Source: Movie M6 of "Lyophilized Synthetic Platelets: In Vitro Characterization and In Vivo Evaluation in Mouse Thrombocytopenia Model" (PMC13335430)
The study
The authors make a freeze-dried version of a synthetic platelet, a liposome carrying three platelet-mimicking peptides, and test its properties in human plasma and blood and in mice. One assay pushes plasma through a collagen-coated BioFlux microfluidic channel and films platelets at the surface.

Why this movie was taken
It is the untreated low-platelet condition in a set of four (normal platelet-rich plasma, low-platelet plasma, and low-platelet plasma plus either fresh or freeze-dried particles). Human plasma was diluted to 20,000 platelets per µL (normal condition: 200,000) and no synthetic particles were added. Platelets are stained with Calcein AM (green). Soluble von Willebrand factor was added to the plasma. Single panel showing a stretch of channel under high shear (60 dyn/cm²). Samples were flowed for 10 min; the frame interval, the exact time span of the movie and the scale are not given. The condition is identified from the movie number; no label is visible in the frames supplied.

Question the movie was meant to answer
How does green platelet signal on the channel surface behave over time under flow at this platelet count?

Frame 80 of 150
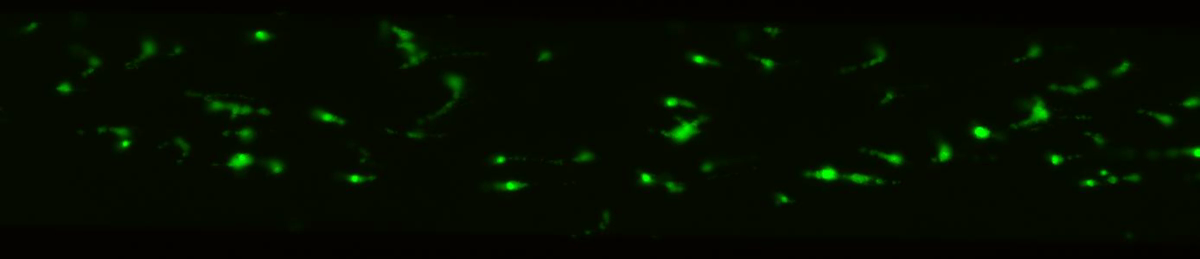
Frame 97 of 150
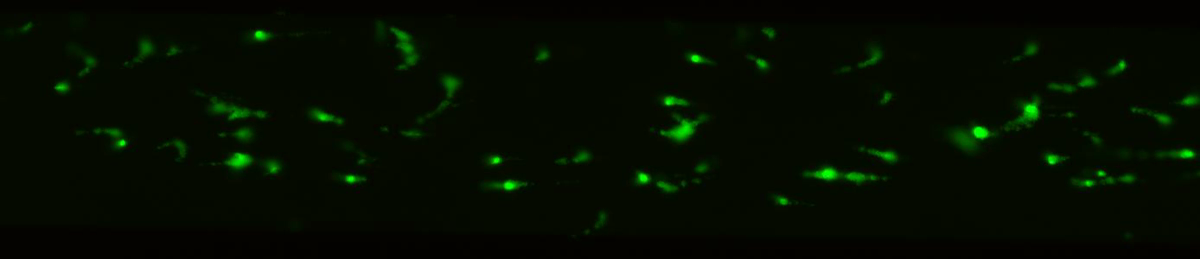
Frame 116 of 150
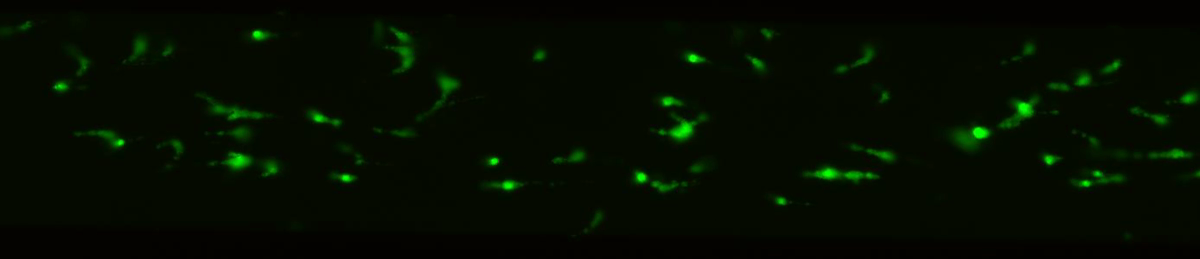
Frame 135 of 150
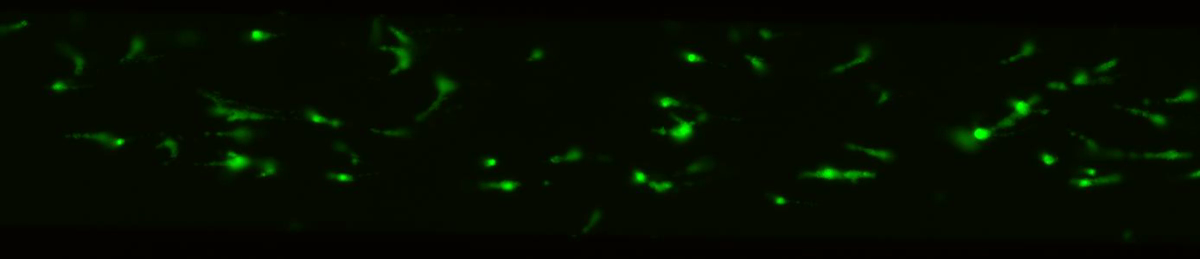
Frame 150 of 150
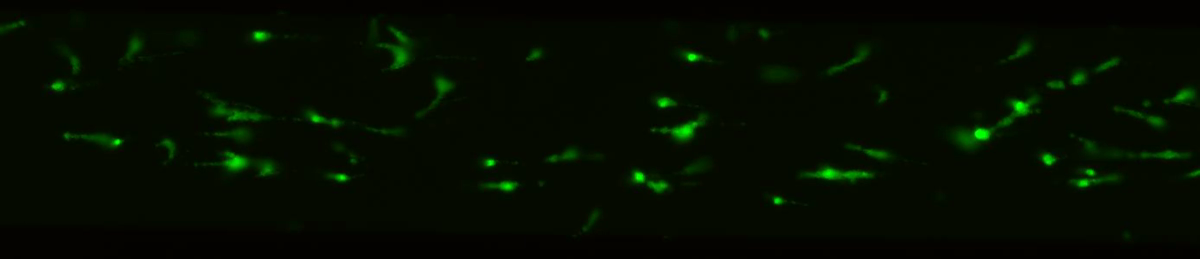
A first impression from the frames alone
A tethered platelet bead is reeled toward its head at a near-constant pace and keeps coming after the head stalls. Seen: faint dots on a thin thread collect into one distinct bead by about frame 90. The bead then closes on the branched head roughly linearly until frame 150, ending at less than half its starting distance. From about frame 128 the head and the isolated cluster near it barely move, yet the bead keeps approaching, so stage drift or shared substrate movement cannot explain it. Inference: if the thread side is downstream, the bead is pulled against high shear. That suggests active shortening of a membrane tether or platelet strand at a speed that varies little with length, more like a motor or membrane reabsorption than elastic recoil, which should slow as it shortens. Established: platelets pull membrane tethers under shear and contract through actomyosin. Steady upstream retrieval of a downstream bead is not something the assay set out to show.

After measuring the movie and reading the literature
Platelet bead hauled upstream along a shortening thread
In fast-flowing plasma, one small bright bead, probably platelet material, that lies downstream of a stuck clump moves steadily back toward it, apparently against the flow; what pulls it was not tested.

What could not be tested comes first: no inhibitor, thread label or flow tracer exists for this movie, and gap closing was measured for one bead only.

When platelets stick to collagen under fast flow, clumps trail strands. Here one strand carries a bead that is drawn back to its clump. The observation holds. Two faint dots merge at about frames 80-86 and the bead is then one continuous track to frame 150. Its distance from the clump centre falls from about 42 to 17 pixels, nearly linearly, at 0.42 pixels per frame, with a slight speeding up. In frames 128-150 the bead moves 10.2 pixels, the clump 1.3 and the isolated neighbour none. Drift is excluded as the cause.

Flow is probably left to right. In 3 of 3 checked events a cluster vanishes and a blurred one appears to its right, one clearly. Flickering tails are stronger on the right in 174 of 252 samples, and moving signal shifts right in two sister movies; the same correlation is uninformative in this movie and leans left in M5. So the bead probably travels upstream.

The interpretation is partly supported. Upstream retrieval favours active shortening by platelets, but that is inference. A constant-speed motor is not shown: in the channel frame the bead slows from 0.82 to about 0.47 pixels per frame, and the gap closes evenly because the clump slows too. A dim dot on the thread keeps its distance while the outer part shortens, then closes in turn, which suggests serial collapse and speaks against reeling at the base alone. Passive recoil under falling drag remains possible.

The bead sits in a wider movement. In this movie 84-98% of 43-49 tracked patches creep left per window, and 6 of 6 picked satellites move left, 4 of them slowing late. The normal-count plasma movie creeps left early (99% of 73) and less later (32% of 59). Movies with particles move slightly right; low-platelet whole blood has a median of zero with a small leftward excess. With one movie per condition this is only a lead.

The source paper's text, Figure 4 and captions report accumulation and colocalization, not strand motion; pictures inside the supplement were not viewed. The nearest opened paper shows myosin-dependent platelet traction and adhesion, and another scores thrombus contraction under flow. What is left as new is one tracked bead moving upstream: a new case of a known kind.

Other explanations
1. Passive recoil as drag falls (pressure decay, or shelter behind the head): about 25%. For: decelerating collective creep in M5 and M6; flow was not measured. Against: gap closing is not exponential to zero and does not slow; bead continues when head and neighbour have stopped. Not excluded.
2. Reeling or membrane reabsorption at the head base alone: about 7%. Against: inner dot does not approach the head in frames 84-108.
3. Drag from right-to-left flow: about 5%. For: symmetric correlation in M6, leftward in M5. Against: 3 of 3 checked jumps and tail asymmetry.
4. Stage drift: under 1%. Displacements differ among neighbours.
5. Succession of different platelets: under 2% after frame 86; before 86 more than one dot does contribute.
6. Head growth mimicking a smaller gap: under 2%; the bead itself moves 42 px.

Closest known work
Nearest opened: PMC10877441 (passages): myosin IIA inhibition cuts platelet traction force and, at high dose, adhesion under flow. Same: a contractile engine relevant under shear. Differs: no retrieval of a downstream bead in the passages read. Left as new: a frame-by-frame track of one bead drawn upstream.
PMC7368055 (passages opened): scores thrombus contraction in flowing whole blood. Same: contraction under flow. Differs: coarse score, no tracks.
PMC3257114 (passages opened): review of flow and platelet retraction forces; cites Dopheide 2002 (tethers), Nesbitt 2009 and Ono 2008 (fibrin-independent contraction), not opened, any of which may already show this.
PMC5668372 (abstract only): hand-over-hand filopodial shortening of fibrin fibres. Differs: fibrin clot.
PMC13385270 (abstract only): tethers on VWF or fibrin under flow; bodies detach. Differs: no retrieval in the abstract.
PMC7596481 (abstract only): growth and shrinkage of high-shear clots. Differs: bulk.

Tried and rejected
Tracker jumped outward at frames 79-81 between two dots; rates before 86 are not used. Template matching hits its search limit for some patches; one supposed wall mark stayed within 1.4 px while another shifted about 3.5 px, so a small drift cannot be ruled out but is far below the bead's motion. Transient correlation gave no direction in M6 and leaned left in M5. The automatic jump detector mostly found creeping edges, with mixed directions in all four movies; only the three visually checked M6 events are used. One M6 satellite track (y176, x740) is erratic (rms 5.5 px) and probably switches objects. M10 median is 0, yet slightly more patches move left than right late on (20% v 3% of 30; 24% v 3% of 29). No physical speed given: scale not measured.

